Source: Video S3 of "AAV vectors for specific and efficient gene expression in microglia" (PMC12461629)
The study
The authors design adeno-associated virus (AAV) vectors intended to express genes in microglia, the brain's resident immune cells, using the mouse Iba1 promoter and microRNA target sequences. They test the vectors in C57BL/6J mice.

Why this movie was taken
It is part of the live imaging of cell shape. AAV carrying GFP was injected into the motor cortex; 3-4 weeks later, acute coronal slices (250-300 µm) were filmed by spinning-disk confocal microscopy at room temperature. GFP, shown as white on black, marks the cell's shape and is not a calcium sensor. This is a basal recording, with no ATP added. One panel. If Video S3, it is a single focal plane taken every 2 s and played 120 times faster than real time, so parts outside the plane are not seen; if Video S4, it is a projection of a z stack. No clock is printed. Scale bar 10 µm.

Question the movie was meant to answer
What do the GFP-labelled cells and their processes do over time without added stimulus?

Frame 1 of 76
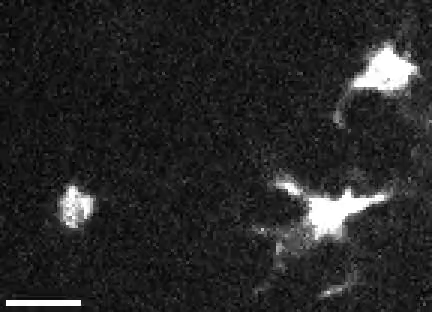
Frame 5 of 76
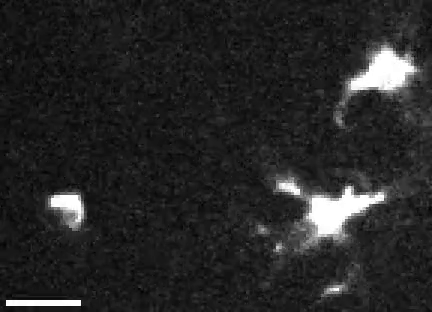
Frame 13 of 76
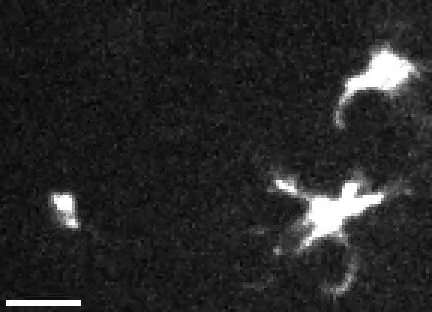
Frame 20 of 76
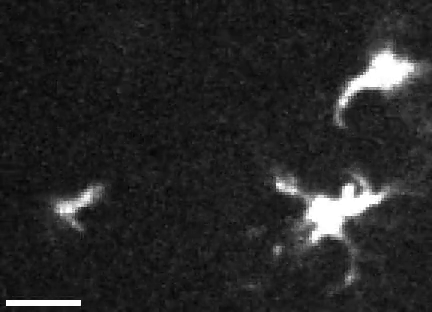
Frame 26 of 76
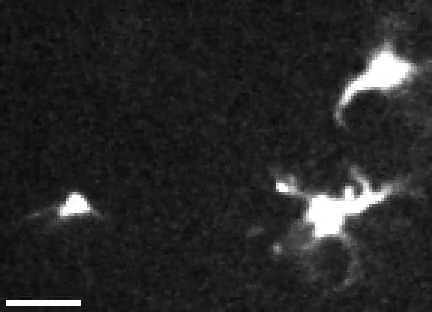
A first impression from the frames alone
A compact, cell-like body turns into a dim filamentous structure through repeated gather-and-spread cycles without net migration. Seen: a body about 5 µm wide opens to a V (frame 20), compacts (26-33), spreads and compacts again (37-43), becomes a strand and arch (46-56), beads (58-63), and ends as a dim V. Earlier measurement put its in-focus signal loss above 80%, while the two somata remain in place. Inference: a branch ending fed by an unseen stalk could exchange cytoplasm with parts outside the plane. A small amoeboid cell moving axially is the alternative. Bulky lobes that repeatedly empty and refill would differ from the usual picture of steadily growing and shrinking thin tips. The identity is unresolved.

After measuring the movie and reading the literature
Blob is probably a restless microglial branch tip
One isolated glowing blob that bunches up, spreads and fades is most likely the end of a microglial branch moving through a thin filmed plane; the authors circled it as branch motion, but its link to a cell was never seen.

What cannot be tested comes first: the one structure in this one movie has no z stack, nuclear dye or identity marker, so neither its identity nor the destination of its signal is shown.

What is seen is real. Over 150 s (76 frames at 2 s) a compact body about 5 µm wide becomes a V, gathers, throws out thin filaments, stretches into a strand and arch, beads and ends as a dim V. Its spread peaks three times, unevenly, at frames 21, 54 and 67. In-plane signal falls 80-89% and the centroid ends 3.3 µm away, so 'repeated cycles without net migration' is too strong. The lower neighbouring cell keeps its signal (1.06) and both cells keep position, which argues against uniform bleaching and drift. The upper cell falls to 0.80 and its saturated area halves, so local focus change may contribute.

The likeliest reading is a microglial branch ending crossing a thin plane (about 80%). In 2 of 2 basal projections covering depth, lobes on visible stalks pass through the same round, wedge, fork and arch shapes, and similar lobes gather and spread in 3 of 3 basal movies opened. None of 7 projected lobe regions ended near the 0.11 seen here; they ended at 0.57-3.52 of start, 5 of 7 at 0.84-1.21.

Several measurements weaken this. No stalk appeared even in 25-frame averages. All 7 regions dipped to 0.24-0.66 of their maximum, and in mmc5 signal tracked area, so projected signal is not a volume. The mmc6 soma control fell to 0.63, and shape-change scores separated lobes from soma cleanly only in mmc5. Most projected lobes are larger than this structure. A small amoeboid cell or fragment remains possible (about 12%). Emptying and refilling through a stalk is untested inference.

The source paper already presents the event. Figure S5A, second row, reproduces this recording and circles this structure as pronounced basal motility of microglial processes; the text and Methods say single planes miss out-of-focus processes and therefore use z stacks. Outside it, the nearest paper opened films cups at process ends forming and retracting in about four minutes in spinal slices; a review describes bulbous tips. Slicing alters microglial shape, so relevance to intact brain is unknown. What is left as new is only the measurement of one structure. A summed, unclipped z stack with a nuclear dye would decide its identity.

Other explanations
1) Small amoeboid or perivascular cell, or detached fragment, moving axially: about 12%. For: isolated, about 5 µm, no stalk found, 3.3 µm net shift. Against: small for a cell body; ends as thin strands rather than a defocused blob; stalked look-alikes in 2 of 2 basal projections. Not excluded. 2) Rigid shape merely rotating or passing through focus: about 3%. Against: forks, arch and beads interconvert (by eye; sharpness not measured). May add to true shape change. 3) Bleaching, drift, focal tilt or encoding as main cause: about 5%. Against: lower cell 1.06, stable centroids, no duplicates. For: upper cell falls to 0.80 and its saturated area halves. 4) Slice-induced or phototoxic motility of a real process ending: compatible with the best explanation, untestable here.

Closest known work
Nearest: PMC12461629 (opened), same recording and structure, called process motility, no quantification found. Outside it, nearest is PMC7250868 (opened): two-photon spinal-cord slices; phagocytic cups at microglial process ends form and retract over about 4 min, more often near injury; differs in tissue, injury and cup shape. PMC7982483 (opened, review): bulbous tips on microglial processes, with Rac activity in zebrafish and suppression by norepinephrine in mouse; differs in stimulus/species. PMC4634193 (opened): baseline tip velocity in acute hippocampal slices, no lobes in passages read. PMC11208608 (opened): slicing makes microglia retract and round up; confound. PMC13365027 (opened): whole-cell mobility in aged slices, the rival's kind. PMC3026789 (opened, word search gave no match). Left as new: only the numbers for this one structure.

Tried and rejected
Correction to my first version: the projections had 7 measured lobe regions, not 6, with 5 of 7 ending between 0.84 and 1.21. Stalk search in 25-frame averages: none, though faint filaments at the structure's edge do show there. Regular rhythm: autocorrelation bump of about 0.3 near 30 s, too few episodes in 150 s. Same field as mmc3: no, best correlation 0.16. Bead controls failed: 2 of 3 undetected, the third tiny and falling to 0.71. mmc6 soma control contaminated or unstable (0.63). Single-plane loss in mmc3 and mmc7 seen only by eye (mmc7 lobe appears by frame 160 and is gone by 360; ATP present). Ten searches found no exact match, but cover only open titles and abstracts.

